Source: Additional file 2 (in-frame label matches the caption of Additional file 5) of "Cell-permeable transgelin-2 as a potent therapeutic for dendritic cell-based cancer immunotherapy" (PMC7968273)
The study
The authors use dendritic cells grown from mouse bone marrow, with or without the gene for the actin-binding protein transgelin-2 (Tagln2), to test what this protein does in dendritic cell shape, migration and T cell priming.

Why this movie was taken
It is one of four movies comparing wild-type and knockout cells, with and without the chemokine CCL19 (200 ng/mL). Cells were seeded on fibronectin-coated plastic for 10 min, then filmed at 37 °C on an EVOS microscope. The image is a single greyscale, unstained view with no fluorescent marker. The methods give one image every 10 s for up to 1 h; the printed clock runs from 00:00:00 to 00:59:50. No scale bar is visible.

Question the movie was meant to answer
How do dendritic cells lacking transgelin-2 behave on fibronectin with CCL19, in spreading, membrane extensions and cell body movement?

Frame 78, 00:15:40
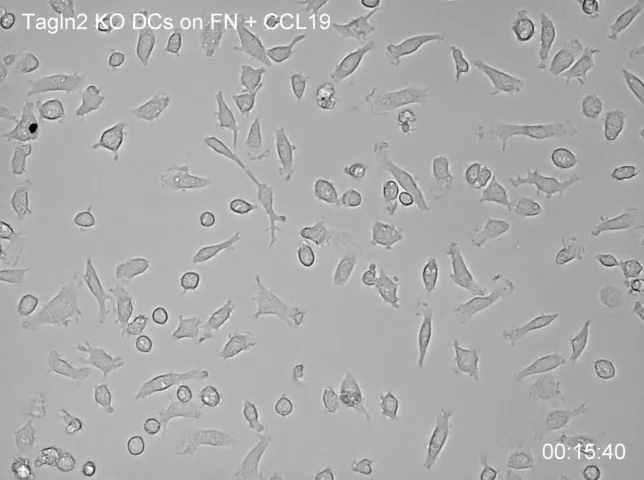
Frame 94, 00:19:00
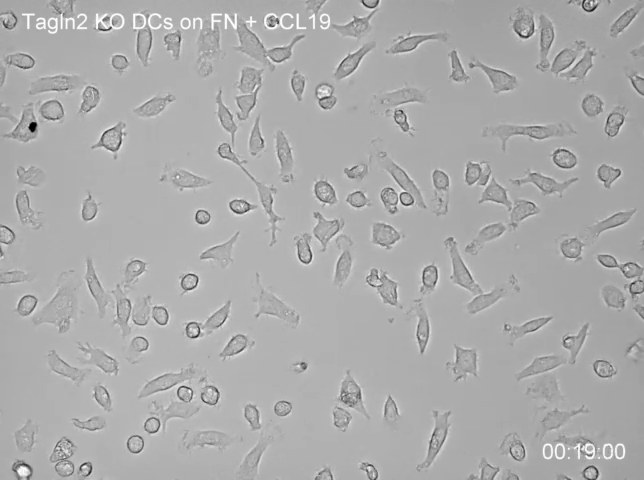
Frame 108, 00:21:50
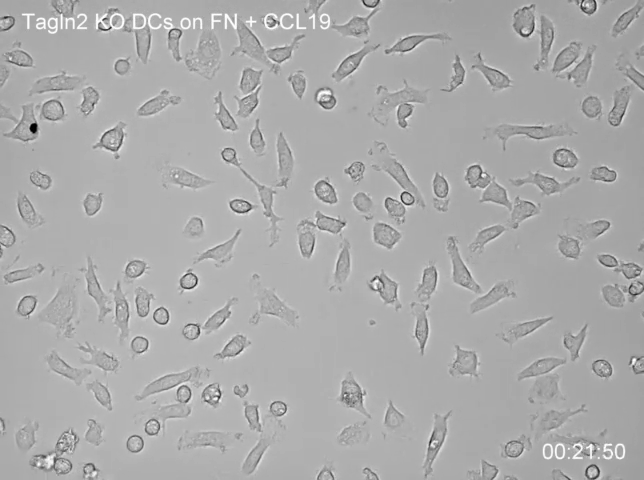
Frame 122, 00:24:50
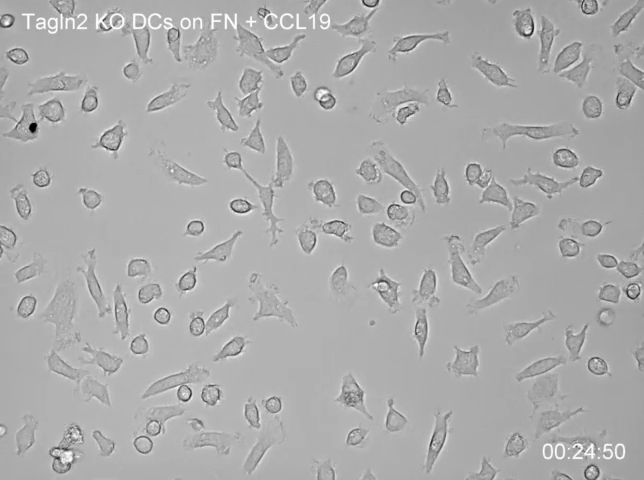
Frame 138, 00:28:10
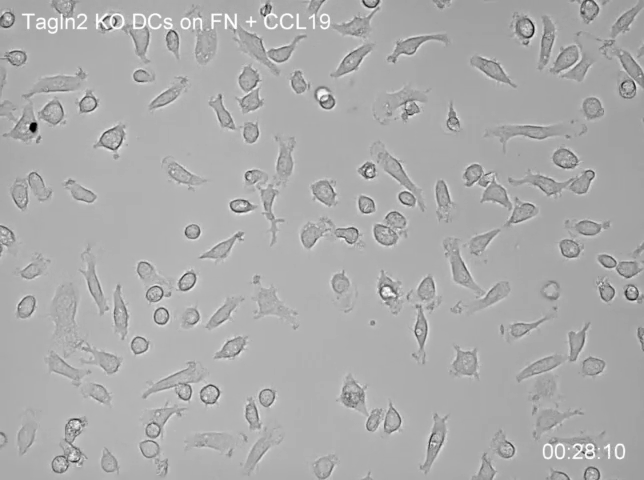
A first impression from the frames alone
Tall cell reverses its front after touching the branched cell, resembling contact inhibition of locomotion. In frames 75-108 the ruffled end faces the branched cell. The lower end reaches that cell by about 116-124. By 133-138 ruffles are at the opposite end, by 149-154 the old front has pulled away, and the body then shifts away. Known: contact inhibition of locomotion repolarises many cells after collision. Inference: this knockout cell may still read contact and flip its front-rear axis within minutes. The notes record the later advance but do not link it to contact.

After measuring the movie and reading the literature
One dendritic cell flips its front after touching
One dendritic cell touched a neighbour with its ruffling front and, about four minutes later, grew a new front at its other end and moved away; whether the touch caused this could not be shown, because untouched cells in the same movie also change direction.

What is not shown comes first. In one cell, a front reversal follows a touch. That the touch caused it is untested for this cell, and a population test did not establish it.

What is seen: a spindle-shaped dendritic cell ruffles at its lower end from about frame 66, toward a branched neighbour. Their processes meet at about frames 106-112, earlier than first noted. At 126-127, some 3-4 minutes later, the quiet upper tip starts to extend, and by 130-134 it ruffles. The lower end thins from 138 and leaves by about 150. Lower-end activity falls from 6.3 to 1.1 while upper-end activity rises from 0.6 to nearly 3, and the body retreats 20 px. Drift is a few pixels and no frames repeat. So the observation is confirmed, and the upper front did not begin before contact.

Two details differ from the fly hemocyte sequence, the nearest result I opened. The new front appears while the old one still ruffles, and the branched partner does not back away. The same cell also lost its lower front early on and rebuilt it at the same end.

I followed the cells in all four movies. By eye, three cells in this movie change their front away from contact, one of them in clear space. With non-overlapping windows and resampling by cell, net reversal followed 5 of 24 front contacts and 7 of 33 contact-free windows here, and 5 of 24 versus 4 of 23 in wild-type cells with CCL19. Looser rules did not change this.

Some measurements point the other way. Per time point, reversal in this movie was more frequent with front contact, 14.7% versus 5.4%. About nine of the 24 cells behind that figure look like mask bridges, but the rest were not retested. Pull-back after contact also leans toward contact under loose rules, 13/47 versus 8/50 here and 21/55 versus 8/36 in wild type. And the event test scores the reported flip as a non-reversal, because its onset is called too early and the flip is slow. A moderate contact effect therefore remains possible.

My reading (inference) is end-to-end switching of a weakly polarised cell, perhaps nudged or blocked by its neighbour, at about 52%; true contact inhibition is about 35%. Nothing here tests transgelin-2. The source paper's Fig. 3b scores morphology, and neither the text found nor Figs 2, 3, 7 and the supplement discuss collisions. Collisions on narrow fibronectin lines, with labelled nuclei and a Rac reporter in both genotypes, would decide.

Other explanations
1. True contact inhibition of locomotion (contact triggers repolarisation), about 35%. FOR: right order in 1 of 1 event, contact 106-112 before new front 126-127; lower activity falls after contact; 20 px retreat; a check association and a check pull-back trend. AGAINST: lower end keeps ruffling to about 136 and the new front appears before the old one is lost, unlike the retraction-first sequence in fly hemocytes, though other sequences of contact inhibition are recognised there; the branched cell shows no matching retreat; no excess of net reversals.
2. Mechanical blocking without a specific contact signal, about 12%. FOR: body advance stalls at y 160-163 in frames 115-135. AGAINST: not separable from 1 in unstained images; untested.
3. Artefact (drift, splice, tracking swap), under 1%: drift 2.5-4 px, no repeats, one label throughout.
4. Effect of losing transgelin-2: untested, with one movie per condition and uncertain file labels; the WT + CCL19 movie gives similar net-reversal counts (5/24 versus 5/24 after contact).

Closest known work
Nearest: PMC4398973 (passages opened), Drosophila hemocyte contact inhibition; lamellae touch 105 s before microtubule alignment, retract about 32 s after it, then new protrusions form. Same: macrophage-like cell, contact, departure within minutes. Differs: both cells retract and retraction precedes the new front; here the new front comes first and the partner stays. Left as new: only one dendritic cell event with that order, cause unproven.
PMC3773336 (passages opened): neural crest head-to-head collisions on fibronectin lines, scored as repolarise, adhere or walk past. Differs: cell type, confinement, many scored collisions.
PMC8321020 (passages opened): change of direction after contact in fly macrophages; similar tracking test, labelled cells in vivo.
PMC8595366 (search abstract only): optogenetic reorientation of neutrophil-like cells, weakly polarised cells reorient; no cell contact.
PMC8033042 (opened by word search): dendritic cells with CCL19; no match for collision terms.
No paper on contact inhibition between dendritic cells found in searches 19, 20, 25, 26, 34, 38, limited to open titles and abstracts.

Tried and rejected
- Fixed-threshold onset of the upper front never fired; replaced by reading every frame by eye.
- Per-time-point contact association: positive in the main movie only; weakened, not abolished, by about 9 of 24 mask-bridged cases.
- First event test, 25-frame follow-up: 0/23 versus 17/140 main, 7/24 versus 17/120 WT; too short for a slow flip.
- Second event test, 45 frames: 5/24 versus 17/63 main; its free windows overlapped, so its Fisher values are not valid and are dropped for the clustered, non-overlapping version.
- Looser onset rules to capture the known event: they find the cell at frame 94 but score it as +9.4 px forward, so the test has no positive control for it.
- Without CCL19 label: other2 4/6 versus 8/19 and other4 2/11 versus 5/13; too few.
- Genotype comparison: abandoned, one movie per condition, labels uncertain.
- Rac or RhoA imaging: cannot be done on this unstained movie.

